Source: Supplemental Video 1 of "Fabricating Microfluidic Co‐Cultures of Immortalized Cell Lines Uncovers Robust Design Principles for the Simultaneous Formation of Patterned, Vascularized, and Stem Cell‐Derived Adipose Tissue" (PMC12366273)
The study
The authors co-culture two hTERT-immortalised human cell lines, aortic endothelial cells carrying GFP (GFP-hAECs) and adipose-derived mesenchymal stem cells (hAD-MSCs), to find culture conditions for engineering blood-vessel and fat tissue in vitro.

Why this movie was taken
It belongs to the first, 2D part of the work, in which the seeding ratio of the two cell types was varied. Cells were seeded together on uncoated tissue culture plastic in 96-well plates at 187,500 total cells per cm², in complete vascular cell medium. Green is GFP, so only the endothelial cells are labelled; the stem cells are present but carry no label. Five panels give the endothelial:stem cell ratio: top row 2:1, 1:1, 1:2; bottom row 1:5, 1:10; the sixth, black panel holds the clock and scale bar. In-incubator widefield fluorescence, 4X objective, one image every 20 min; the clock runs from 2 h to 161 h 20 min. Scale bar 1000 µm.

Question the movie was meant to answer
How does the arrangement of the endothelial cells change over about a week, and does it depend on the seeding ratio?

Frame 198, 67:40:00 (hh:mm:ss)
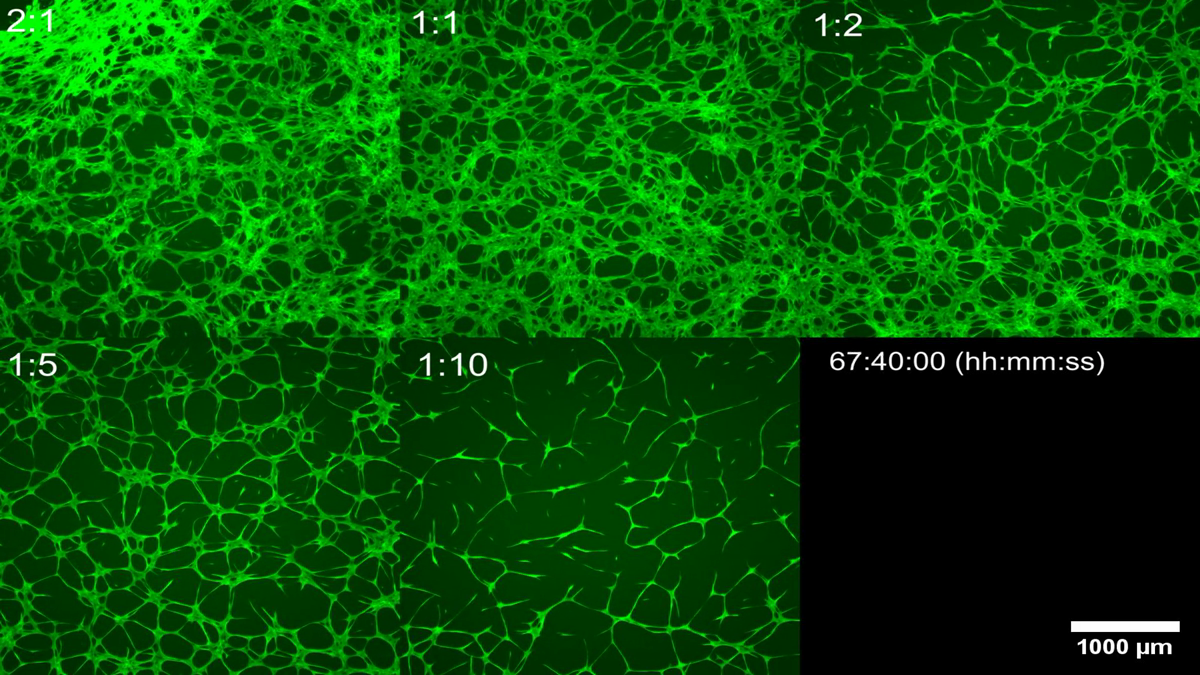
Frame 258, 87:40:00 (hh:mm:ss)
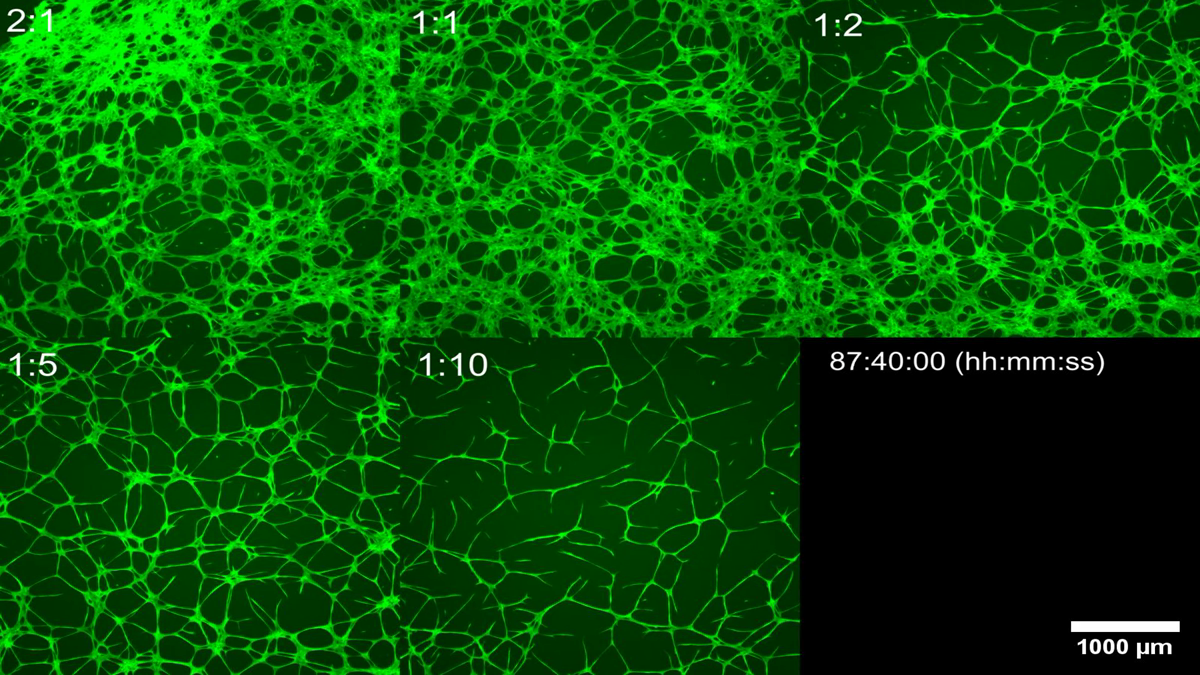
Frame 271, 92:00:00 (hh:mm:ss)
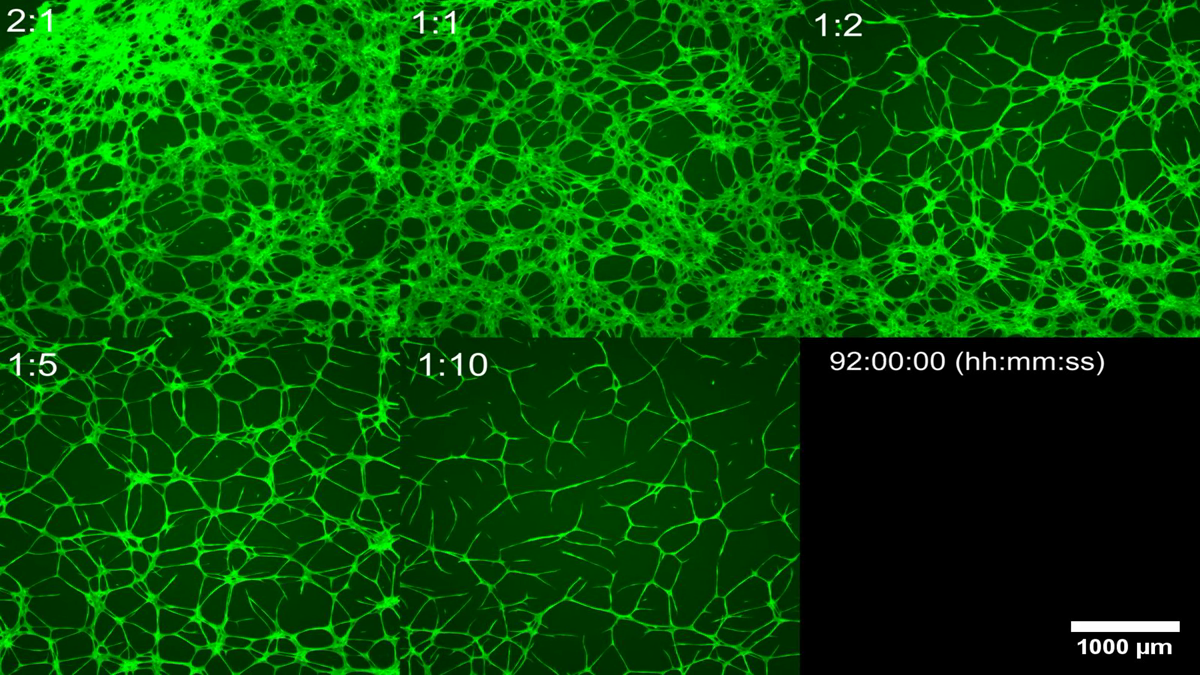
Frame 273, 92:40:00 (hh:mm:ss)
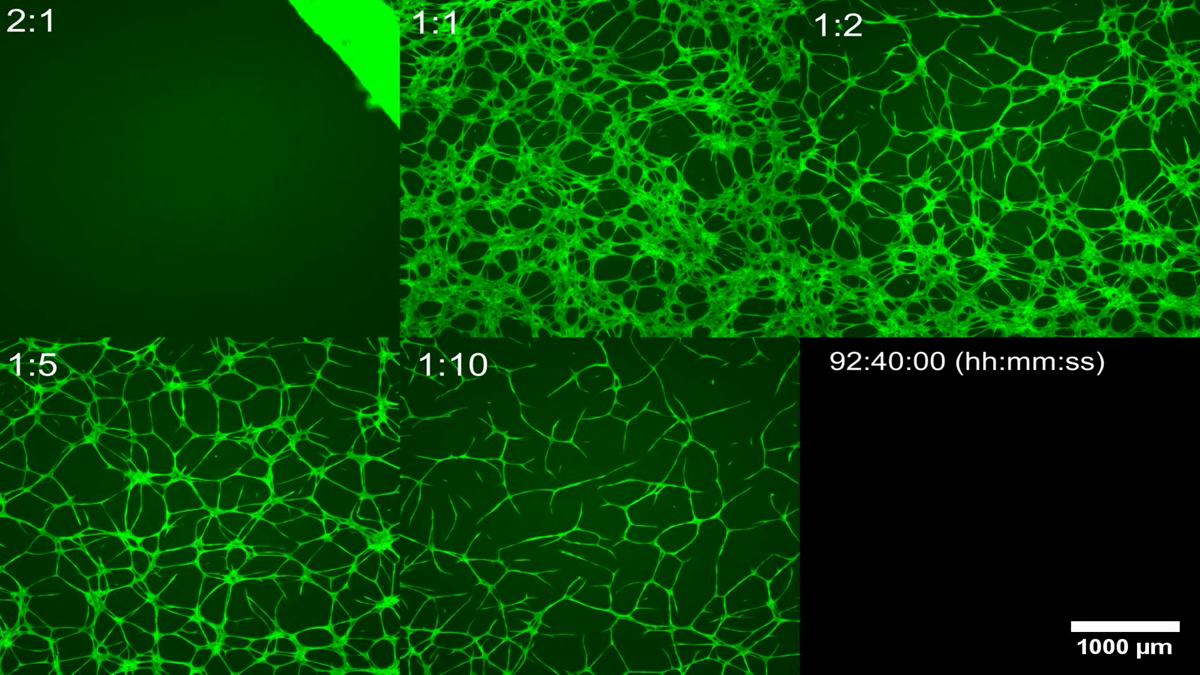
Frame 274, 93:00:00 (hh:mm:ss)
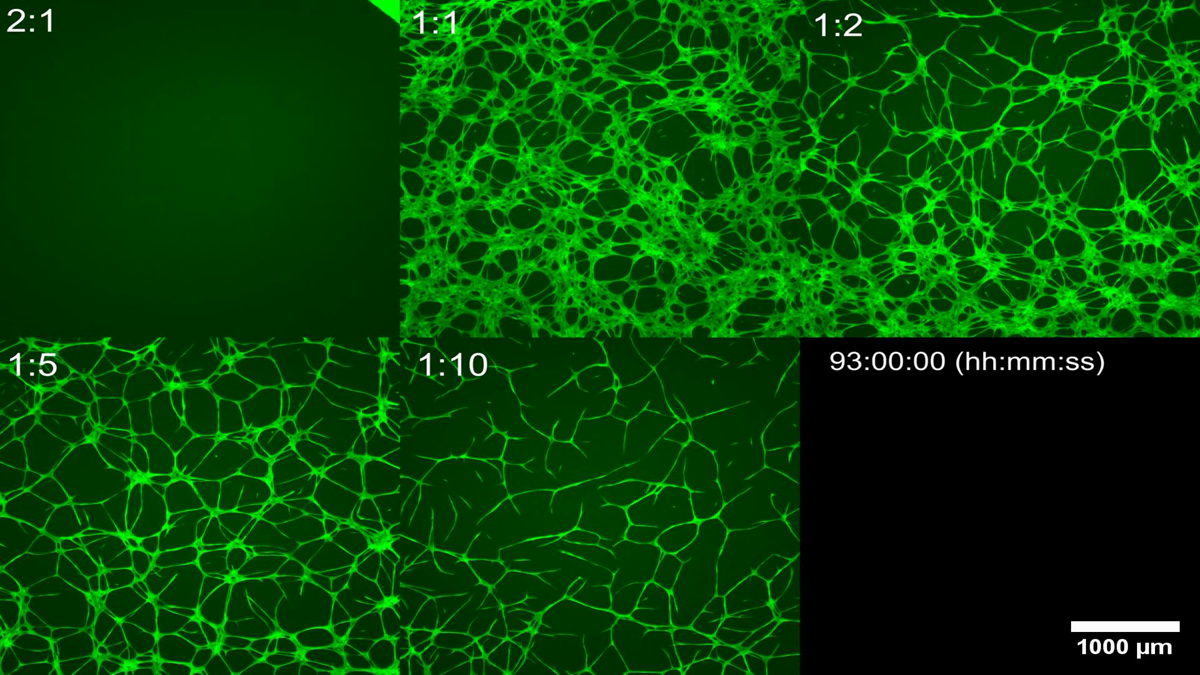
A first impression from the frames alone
Two-step coherent detachment of the most endothelial-rich layer. Seen: the margin springs inward between 65:20 and 65:40 with no jolt in the other wells. The free edge then creeps for about a day. The whole visible layer collapses between 92:20 and 92:40, one frame after a plate-wide disturbance, and ends as a smooth, straight-edged mass at a different corner that withdraws further by 93:00. Inference: stored contractile tension exceeds adhesion, first spontaneously at the edge and then throughout once handling or fluid flow adds load. The first release gives more than 26 h of warning. The other wells survive the same disturbance, so a pre-existing free edge may be what made this layer vulnerable.

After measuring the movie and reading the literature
Endothelial-rich layer retracts at corner, then detaches entirely
In one well, the one with the most endothelial cells, the layer sprang back from a corner of the view, kept pulling inward for a day, sped up for about two hours and then left the view entirely within 20 minutes of a plate disturbance; the paper already reports that such wells detach and suspects tension.

The observation holds, in one well of five; the cause is untested. No drug, coating, force or replicate data are available, and the one causal test that could be run went partly against the first reader: the layer was already pulling away faster about two hours before the disturbance.

In the 2:1 well the top-left margin recoils by up to about 180 µm between 65:20 and 65:40, while the rest of the well and the other four wells stay still. The corner had brightened and drifted inward beforehand, so retraction may have begun outside the field. Tissue behind the new edge then moved inward at about 14 µm/h for 26 h. The edge held for 12 h, then withdrew in bursts. From 89:40 material near the corner doubled its speed.

At 92:20 the plate had been disturbed, with every layer still in place. By 92:40 the 2:1 network had gone, leaving a saturated, nearly straight-edged mass at the opposite top corner that soon withdrew. Mean signal fell 49%; no other well fell more than 2.7% in one frame. Similar jolts at 47:40 and 140:40 suggest feeding, an inference only, since the brightness steps differ in sign.

Counts temper the causal story. Three jolts met 14 attached layers, and one was lost. The 2:1 well survived its first jolt. A trigger is therefore little better than even (about 55%), and coincidence with spontaneous peeling stays open (about 40%). The 1:1 well bares its corner slowly and survives a later, weaker jolt, so a free edge is not sufficient for loss. The paper's earliest 2:1 loss, at 22 h, precedes both steps seen here, so this sequence is not the general route.

The source paper reports detachment of 2:1 and 1:1 layers, cites this video and suspects tension that scales with endothelial number. Fig. 1D omits these hours. Its supplementary images could not be opened, only their legends. Contractility-driven tearing of cell sheets is published for smooth muscle cells, with a myosin inhibitor test. What is left as new is the staging in a single well: recoil, hold, bursts, speed-up, loss. The other two movies are 3D gels and cannot test it. The finding is a finer account of a known culture failure.

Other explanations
Final loss, exclusive options: (i) disturbance completes loss of an already peeling layer, about 45%. (ii) Pipette or flow tore it off directly, about 10%: timing fits, but the layer is intact in frame 272. Together these are the 55% for a jolt trigger. (iii) Spontaneous peeling that only coincided with the jolt, about 40%: for it, speed-up from 264 and 13 of 14 well-jolts without loss; against it, loss fell in the one interval right after a jolt. (iv) Other, about 5%.
Other rivals: stage shift, focus loss or splice, below 2% (surviving wells shift by no more than about 2 px, mass seen leaving over 273-280). Cell death as main cause, about 5% (no scattered debris in GFP; no viability stain). Display saturation creating step 1, below 3% (bare corner and flow do not rest on it).

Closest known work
Nearest is the source, PMC12366273 (opened): same video, same detachment, same tension idea. Left as new: only the staging and timing in one well.
PMC10008632 (opened, passages): smooth muscle sheets. Contractility opens holes (brittle viscoelastic fracture), then retraction, tear-off and clustering; 10 µM blebbistatin cut detached area more than 20-fold at day 3. Same kind of mechanism; differs in cell type and in starting at internal holes; no disturbance trigger in the passages read.
PMC3724772 (opened, passages): fibroblast contraction aids release and shrinkage of co-culture sheets to 4.9-19.5% of dish area, measured at about 30 min; release induced by cooling.
PMC10452915 (opened, passages): fibroblast-endothelial network sheet; no spontaneous detachment in the passages read.
PMC13274700, PMC8046983 (openings only): fibroblast and stem cell sheets contract on release.

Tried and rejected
Plate jolt as cause of step 1: rejected, no shift at 192. Field shift or splice as cause of step 2: rejected. Steady creep for a day: replaced by 12 h hold, then bursts. Steadily accelerating edge: not supported, since the border edge moved as fast or faster at about 244-252; only material speed and local change rise clearly at 264-271. Free edge as sufficient condition: not supported. Threshold tracking of the 1:1 edge failed because of border and label, so corner brightness was used. Phase correlation for 2:1 at 273-274 is meaningless, the layer being gone. Searches on detachment at medium change and on edge peeling gave no direct match among titles and openings.

